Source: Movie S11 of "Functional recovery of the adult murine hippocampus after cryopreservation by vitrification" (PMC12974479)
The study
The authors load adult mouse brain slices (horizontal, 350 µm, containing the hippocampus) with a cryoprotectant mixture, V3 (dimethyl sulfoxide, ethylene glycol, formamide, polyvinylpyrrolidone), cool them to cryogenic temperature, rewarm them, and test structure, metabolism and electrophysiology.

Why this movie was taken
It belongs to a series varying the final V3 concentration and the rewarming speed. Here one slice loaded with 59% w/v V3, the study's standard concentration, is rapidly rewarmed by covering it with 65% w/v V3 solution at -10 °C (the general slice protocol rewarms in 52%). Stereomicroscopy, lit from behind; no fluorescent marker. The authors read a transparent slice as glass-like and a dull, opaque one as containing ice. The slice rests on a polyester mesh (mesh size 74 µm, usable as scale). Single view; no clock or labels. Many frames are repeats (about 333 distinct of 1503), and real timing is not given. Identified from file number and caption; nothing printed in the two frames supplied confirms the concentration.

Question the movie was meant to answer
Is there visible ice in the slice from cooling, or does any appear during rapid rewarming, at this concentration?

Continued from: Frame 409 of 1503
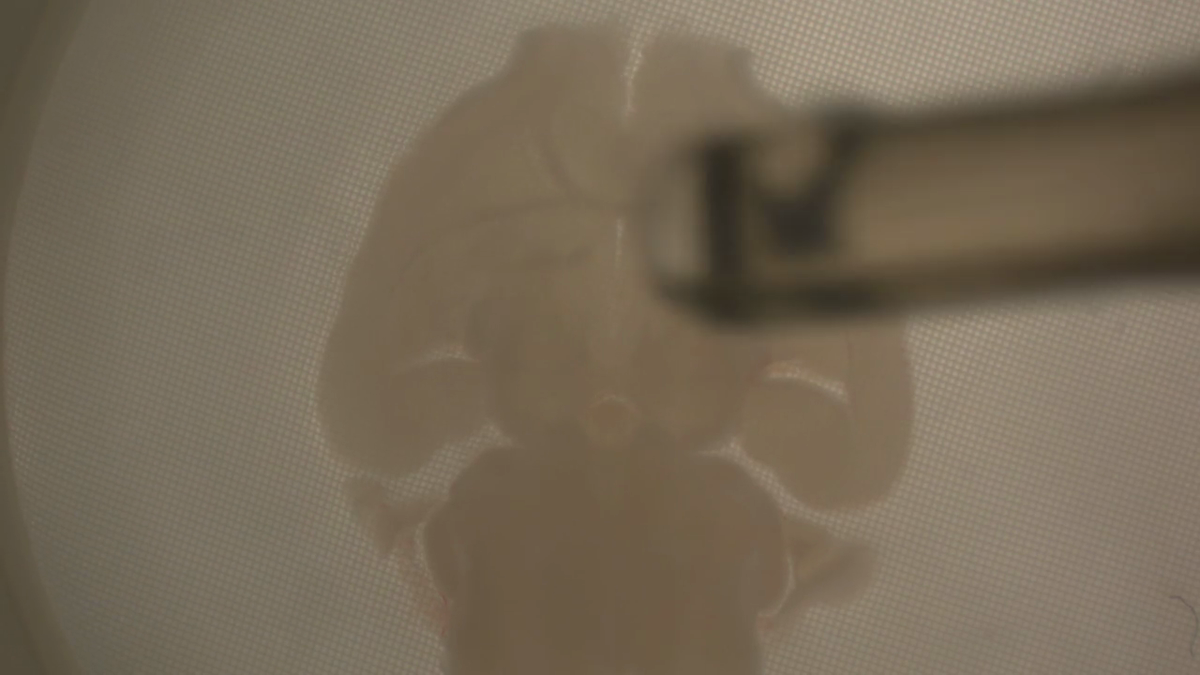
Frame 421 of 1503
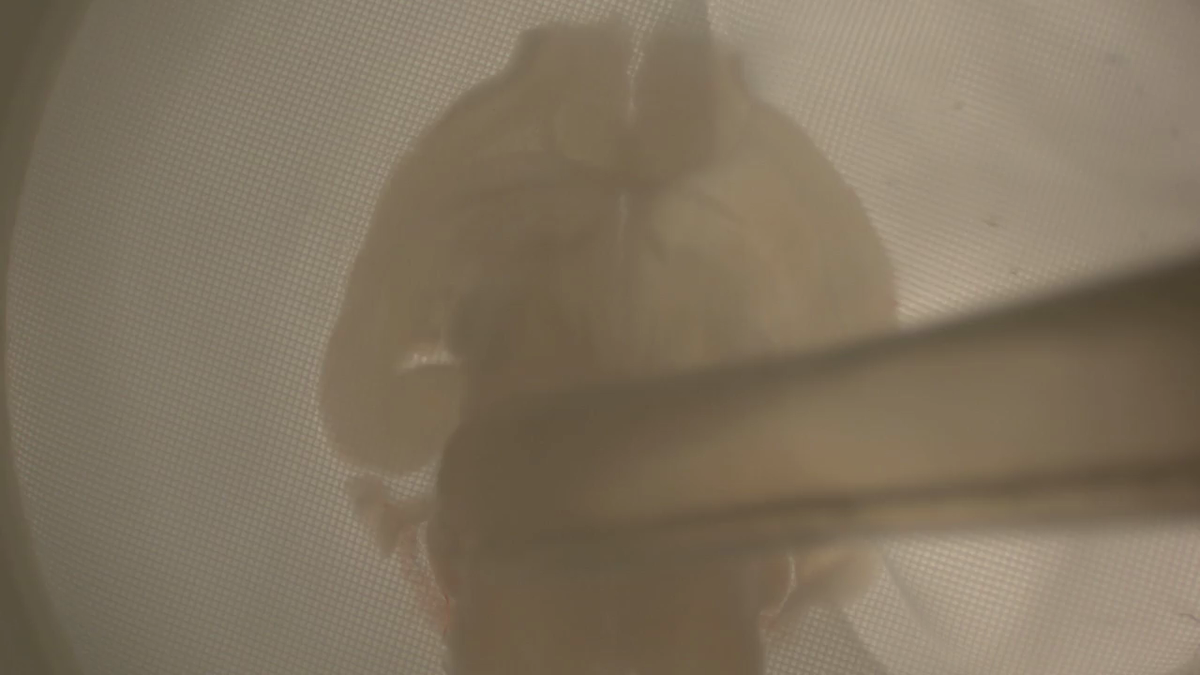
A liquid, presumably the 65% V3, has just reached the slice and is spreading over it, so rewarming is probably beginning. While the tool drew back, the tissue stayed unchanged, with both forward limbs of the commissure distinct. Then the mesh beside one hemisphere became stretched and blurred, and that hemisphere paled as one sheet as far as the midline. A dark band along the midline fits the liquid's sloping leading edge bending light away. A small dark smear on the mesh there, present since arrival, is gone, as frost or loose debris might be once wetted.

Heat should cross 350 µm of tissue within about a second, whereas V3's solutes diffuse far more slowly, so cells would warm before their internal V3 changes much. That brief passage through softened glass is when nuclei could grow into ice.

The dark band and the paler hemisphere have boundaries that cut across anatomy. Ice could do that, but the border continues in front of the tissue onto bare mesh, so the spreading liquid is the better reading. The posterior lobe not yet reached shows no whitening.

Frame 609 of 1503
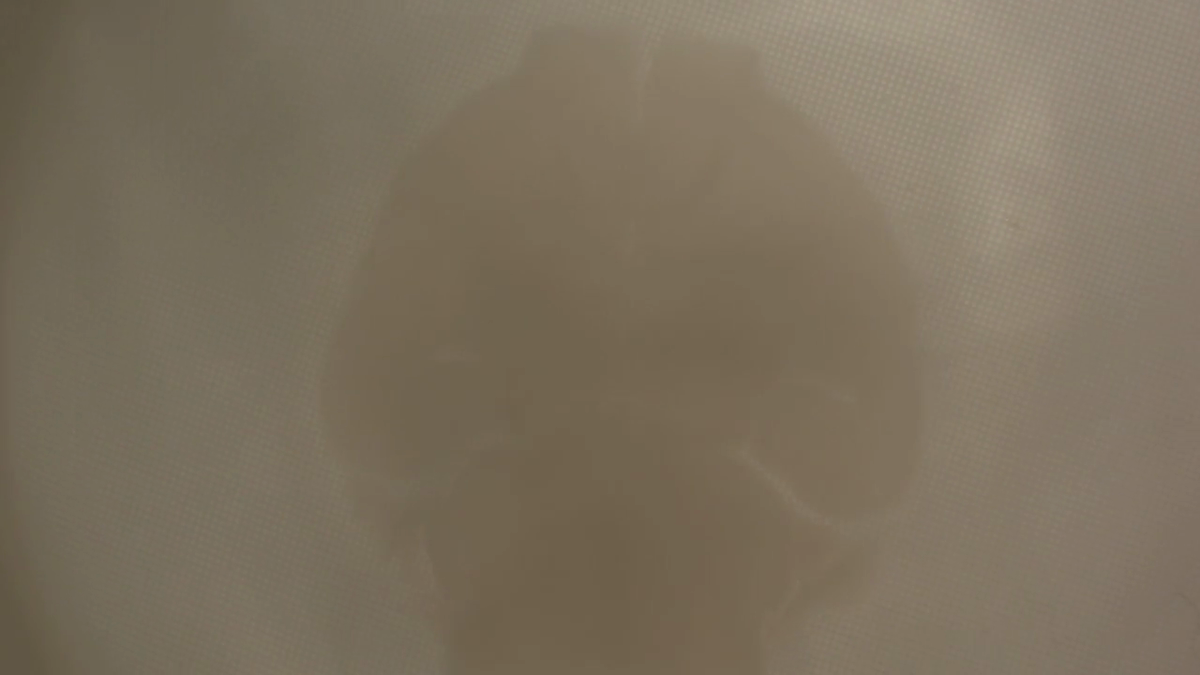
The slice is now probably bathed in 65% V3 and warming toward the solution's -10 °C, with no visible burst of ice. While the tool was still in place, the liquid's edge swept on from the midline across the second hemisphere and out over the mesh. The dark band travelled with it, confirming that it marked the front; behind it the commissure's arch and the ventricular slits stayed distinct, leaving no trail of opacity. The slice then sat displaced by about one mesh repeat, pushed by the flow or shifted by refraction.

Afterwards the commissure faded, reappeared, and then was largely lost. Growing ice could hide it, but the bare mesh loses half to two-thirds of its contrast too, and the haze drifts across the tissue edge, clearing in places before returning. Unevenly mixed V3, cold vapour or condensation fits better, though fine ice could hide beneath.

If the tissue nears -10 °C, 59% V3 should probably make the cells' water thermodynamically unable to stay frozen, so small crystals would melt. The more concentrated bath should also draw some water from cells, but the slice's width stays within about 1% of its value before delivery.

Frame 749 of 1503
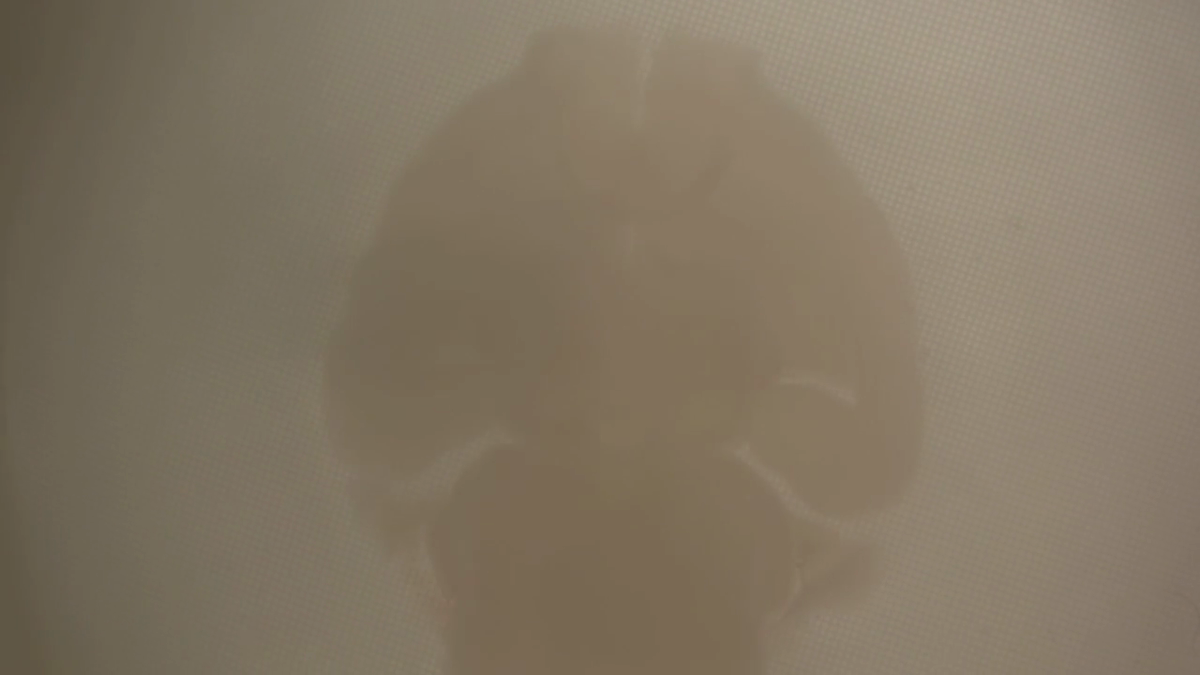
The slice shows no sign of ice growing in it as it probably approaches the temperature of the 65% V3. One hemisphere becomes easier to read: its ventricular slit, the gap behind its posterior lobe and a faint forward limb of the commissure return, while haze lingers over the other hemisphere and the mesh beside it. Features I reported as largely lost were therefore mostly veiled, since tracts hidden by growing ice would be unlikely to reappear one side at a time with the haze. Unevenly mixed, viscous V3 or condensation remains the likely cause.

The tracts are still fainter than before delivery. Residual haze could explain this, as could less scattering by myelin, or fine ice.

Water can now probably move across membranes again, and the stronger bath should draw some out of cells, yet the slice's outline is unchanged. Cold should still keep metabolism and V3's chemical toxicity slow, and transparency says nothing about viability.

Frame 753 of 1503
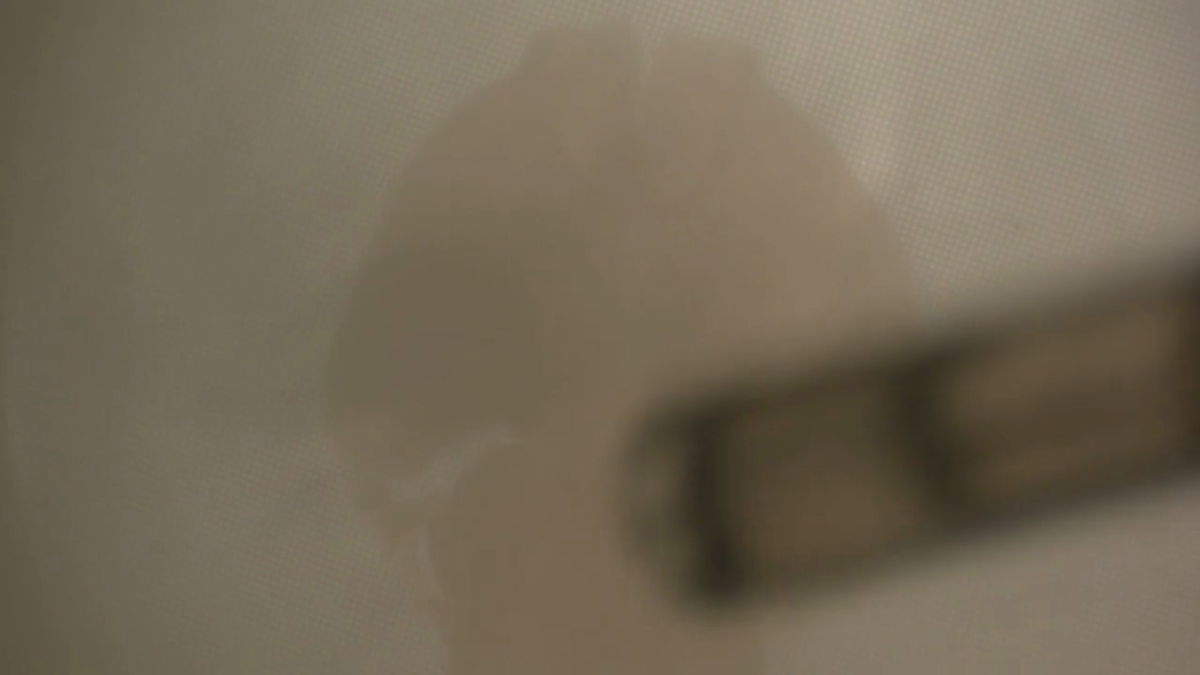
The slice's rewarming bath is probably about to be stirred or topped up, as a tool like the earlier one returns over a posterior lobe and the brainstem. If this is another dose of 65% V3, replacing liquid chilled by the cold tissue and holder would steepen the heat flow into the cells. My suggestion that the slice was nearing -10 °C may then have been premature.

The commissure and midline cleft fade again, starting before the tool reaches the tissue, and a dull patch deepens over the opposite hemisphere. Ice growing in incompletely loaded tissue could do this. However, the patch's soft border ignores anatomy, and mesh outside the tissue blurs or distorts too, so haze or unevenly mixed V3 remains likelier; fine ice beneath is not excluded. The uncovered posterior lobe keeps its margin and the gap behind it, without whitening or swelling, so neither coarse ice nor a gross volume change is evident there.

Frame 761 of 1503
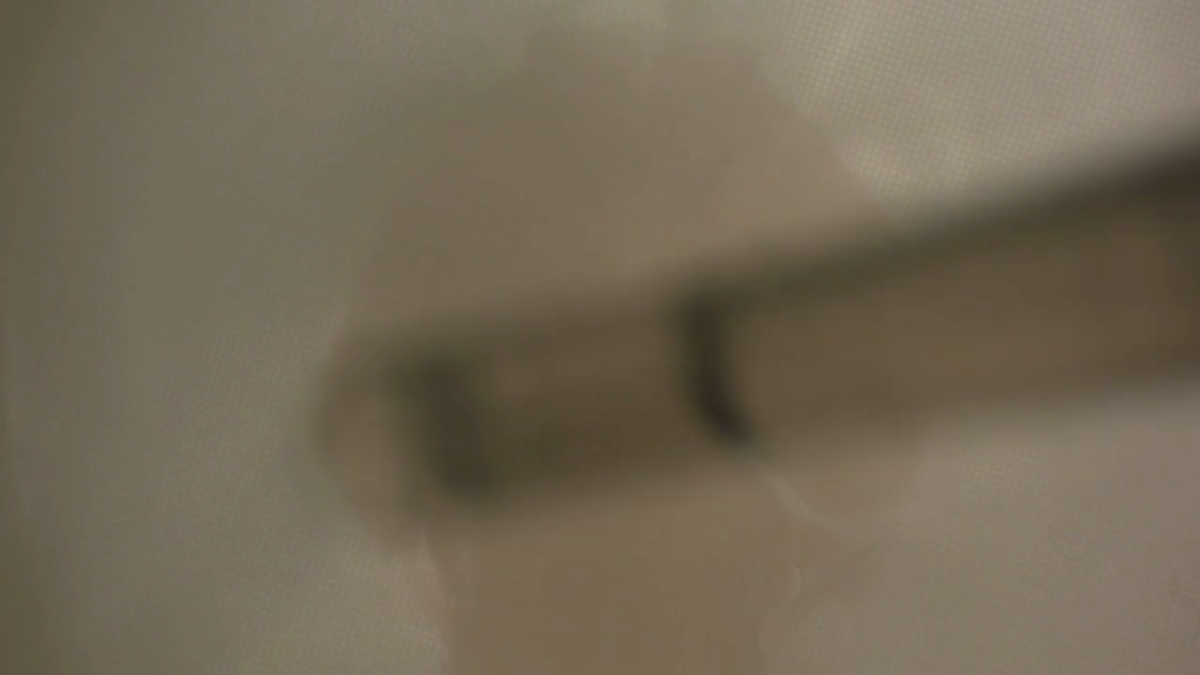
The slice is probably being stirred or given more 65% V3, with no sign that its tissue is crystallising. As the tool sweeps back over the brainstem and then across both posterior lobes, the dull patch over one hemisphere moves forward and spreads past the tissue edge, veiling the frontal margin and mesh together. Ice formed in the tissue would stay where it grew, so this strengthens my reading of a moving layer of vapour or unevenly mixed V3. Bright, stretched mesh beside the opposite frontal edge also suggests moving liquid bending the light.

When the tool briefly uncovers the other posterior lobe, its ventricular slit is visible; later the gap behind that lobe also shows, without whitening. The commissure remains lost, so fine ice is not excluded. Mixing would thin the cold boundary layer on the tissue and probably speed the cells' last stretch of warming, but no frame reports their temperature.

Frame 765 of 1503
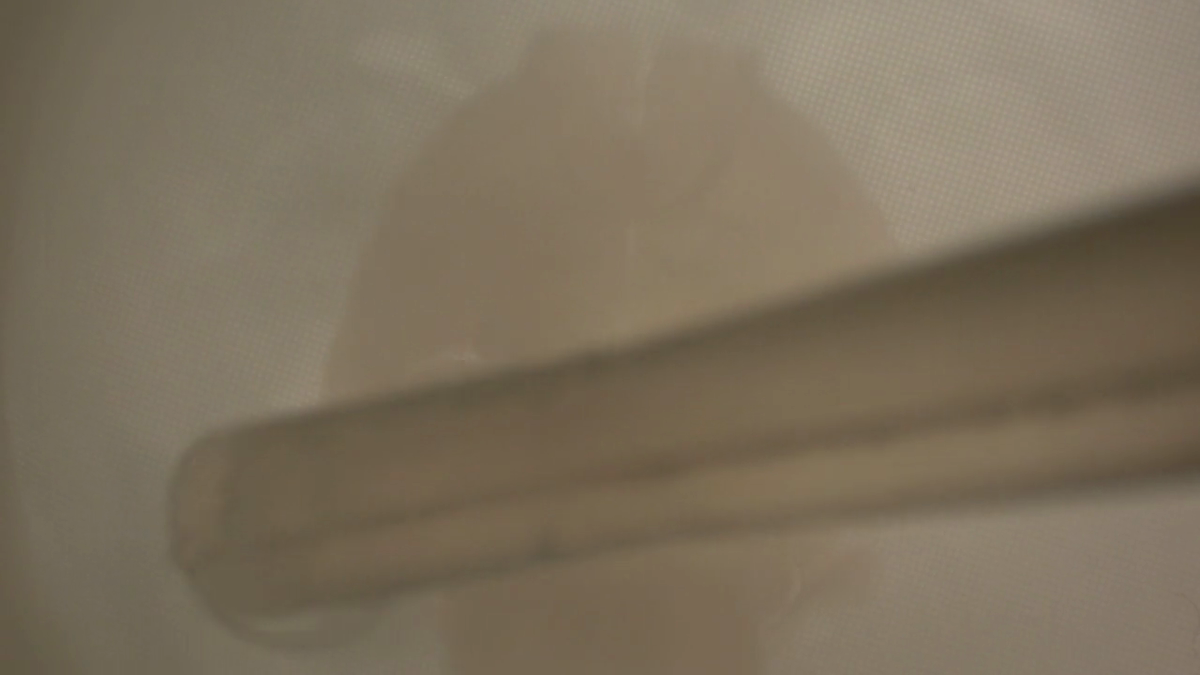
The slice shows no sign of crystallising as more 65% V3 is probably delivered. A clear, rounded bulge at the tool's tip gives way to a curved liquid-like contour beside the slice, favouring fresh solution over stirring alone. The dullest patch lifts from the frontal margins, and the frontal cleft, the narrow midline slit and one posterior lobe's ventricular slit sharpen. Tissue ice could melt, but it could not explain a veil over the mesh, so a partly washed-away layer of vapour or poorly mixed V3 remains the better reading.

The veil has thinned rather than gone: the bare mesh beside both frontal margins still has only about a third or less of its contrast before delivery. The commissure is correspondingly faint, with one forward limb just traceable and most of the arch lost. Veiling can therefore account for its fading without invoking clearing myelin or fine, even ice, although neither is excluded. The mesh still cannot be seen through the tissue, so this is not proof of clearing. The exposed hemispheres keep their outline, with no gross swelling or shrinkage.

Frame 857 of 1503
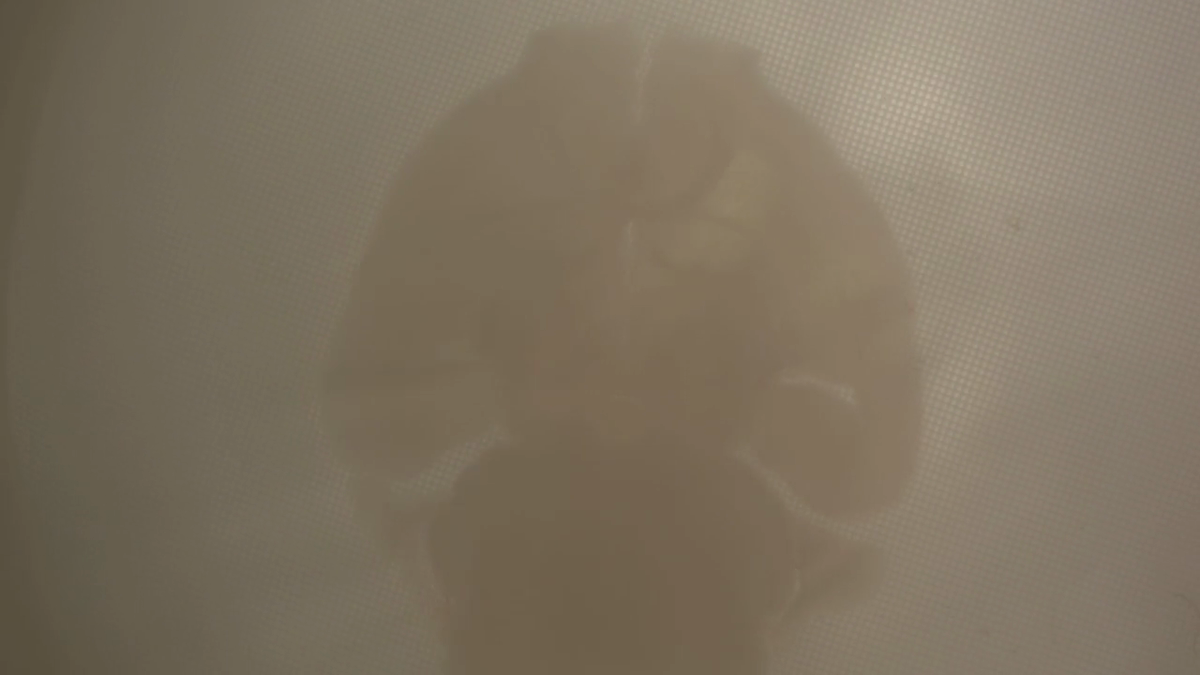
The slice is probably sitting in 65% V3 and still warming, with no lasting opacity to suggest that its water is crystallising. After the tool withdrew, leaving a rounded bubble or droplet that later vanished, the commissure's arch and forward limbs re-emerged and both ventricular slits showed. This return shows that veiling accounts for much of the commissure's earlier loss, and weakens the case for tract contrast being erased by fine ice or by clearing myelin. By the end the limb and slit on one side had dimmed again, but the bare mesh on that side dimmed at least as much, so this too fits veiling.

Pale areas appeared first near the midline, then beside one commissural limb and in the lateral cortex. They might suggest local clearing, but they shift too readily, and similar bright patches wander over the neighbouring mesh, so gaps in vapour or uneven liquid bending the light are likelier. Water may now be leaving cells for the stronger bath, yet the outline and the gaps behind the posterior lobes show no gross shrinkage. Fine, even ice remains unexcluded.

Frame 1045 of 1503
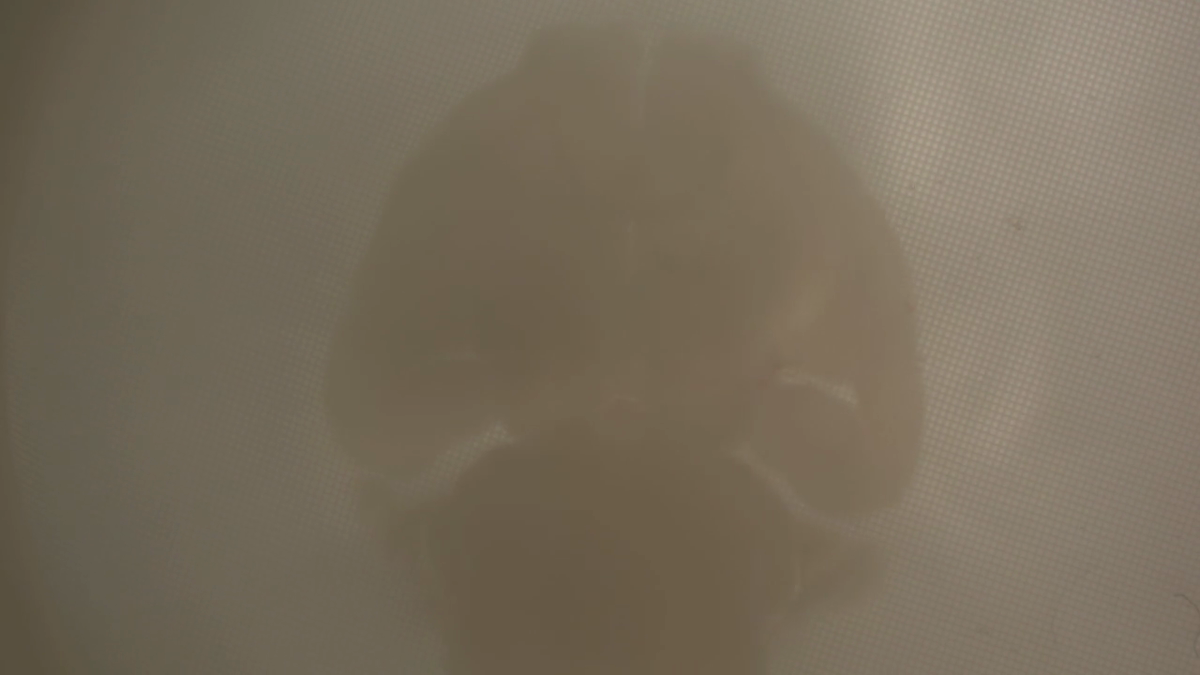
The slice shows no lasting change, which suggests that no visible wave of ice growth is passing through it while it sits in what is probably the 65% V3 bath. The commissure's forward limb on one side sharpened, faded, returned and was then largely lost with the midline slit, while the ventricular slit beside the probable hippocampus on that side persisted. Crystals growing in tissue should build up opacity steadily, and melting should remove it steadily; this back-and-forth fits drifting vapour or unevenly mixed V3 better. The pale patches also moved and vanished, so they do not mark clearing tissue.

The gap behind the opposite posterior lobe ends brighter and seems wider, with mesh visible inside. Cells losing water to the stronger bath could retract the lobe, but the outer margin and the other gap have not shifted, so local clearing of the veil is likelier. The renewed dullness over the central tissue still leaves fine ice unexcluded.

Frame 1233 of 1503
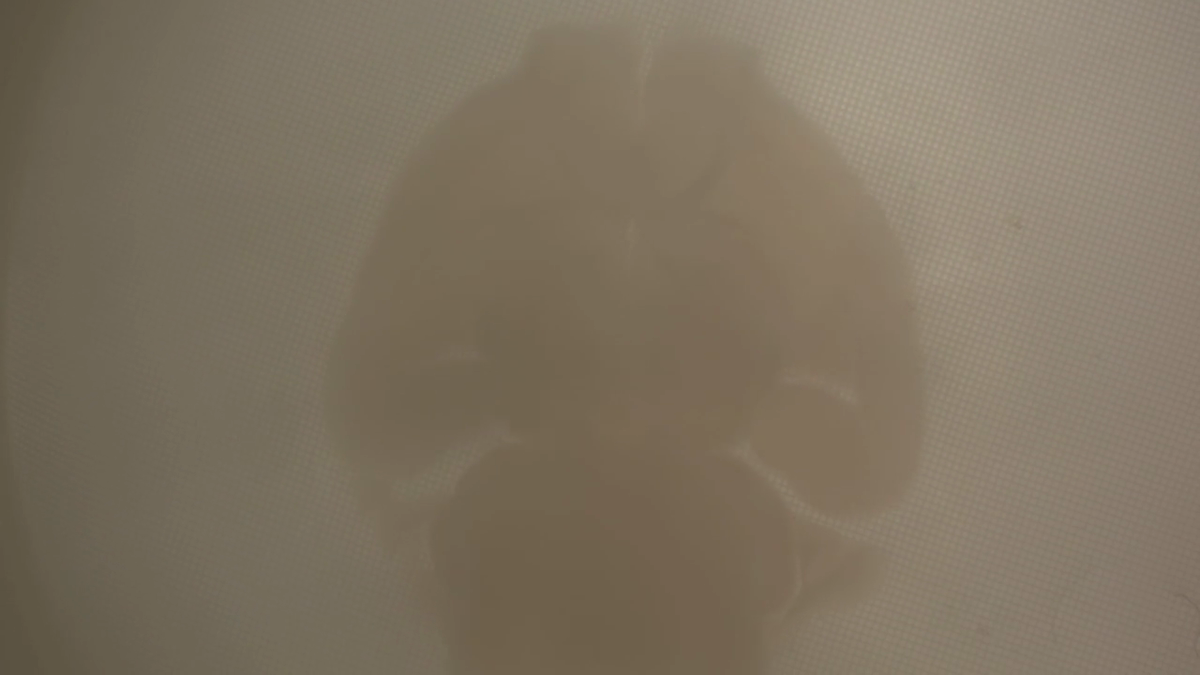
The slice has neither dulled nor cleared lastingly, so its tissue water shows no visible sign of either freezing or melting in the probable 65% V3 bath. The commissure's forward limbs and the midline slit come and go separately, then show together at the end, one limb clear and the other faint, while the ventricular slit in the previously dull hemisphere returns and stays. Bright patches still wander over the bare mesh, so the veil remains the likelier cause, and the central dullness I noted last time was at least partly veiling.

This also bears on ice from cooling. If much had formed and then melted as the cells warmed, the tissue should end clearly more transparent than on arrival. It is only about 5-7% brighter relative to the bare mesh than before delivery, and the ventricular slits have meanwhile lost about half their contrast or more, so stray light from the veil explains this better than melting. Ice that persisted would also give little gain.

The gap behind the posterior lobe has dimmed again without the outer margin moving, which further weakens retraction by osmotic water loss. The mesh remains hidden beneath the tissue, so fine, even ice is not excluded.

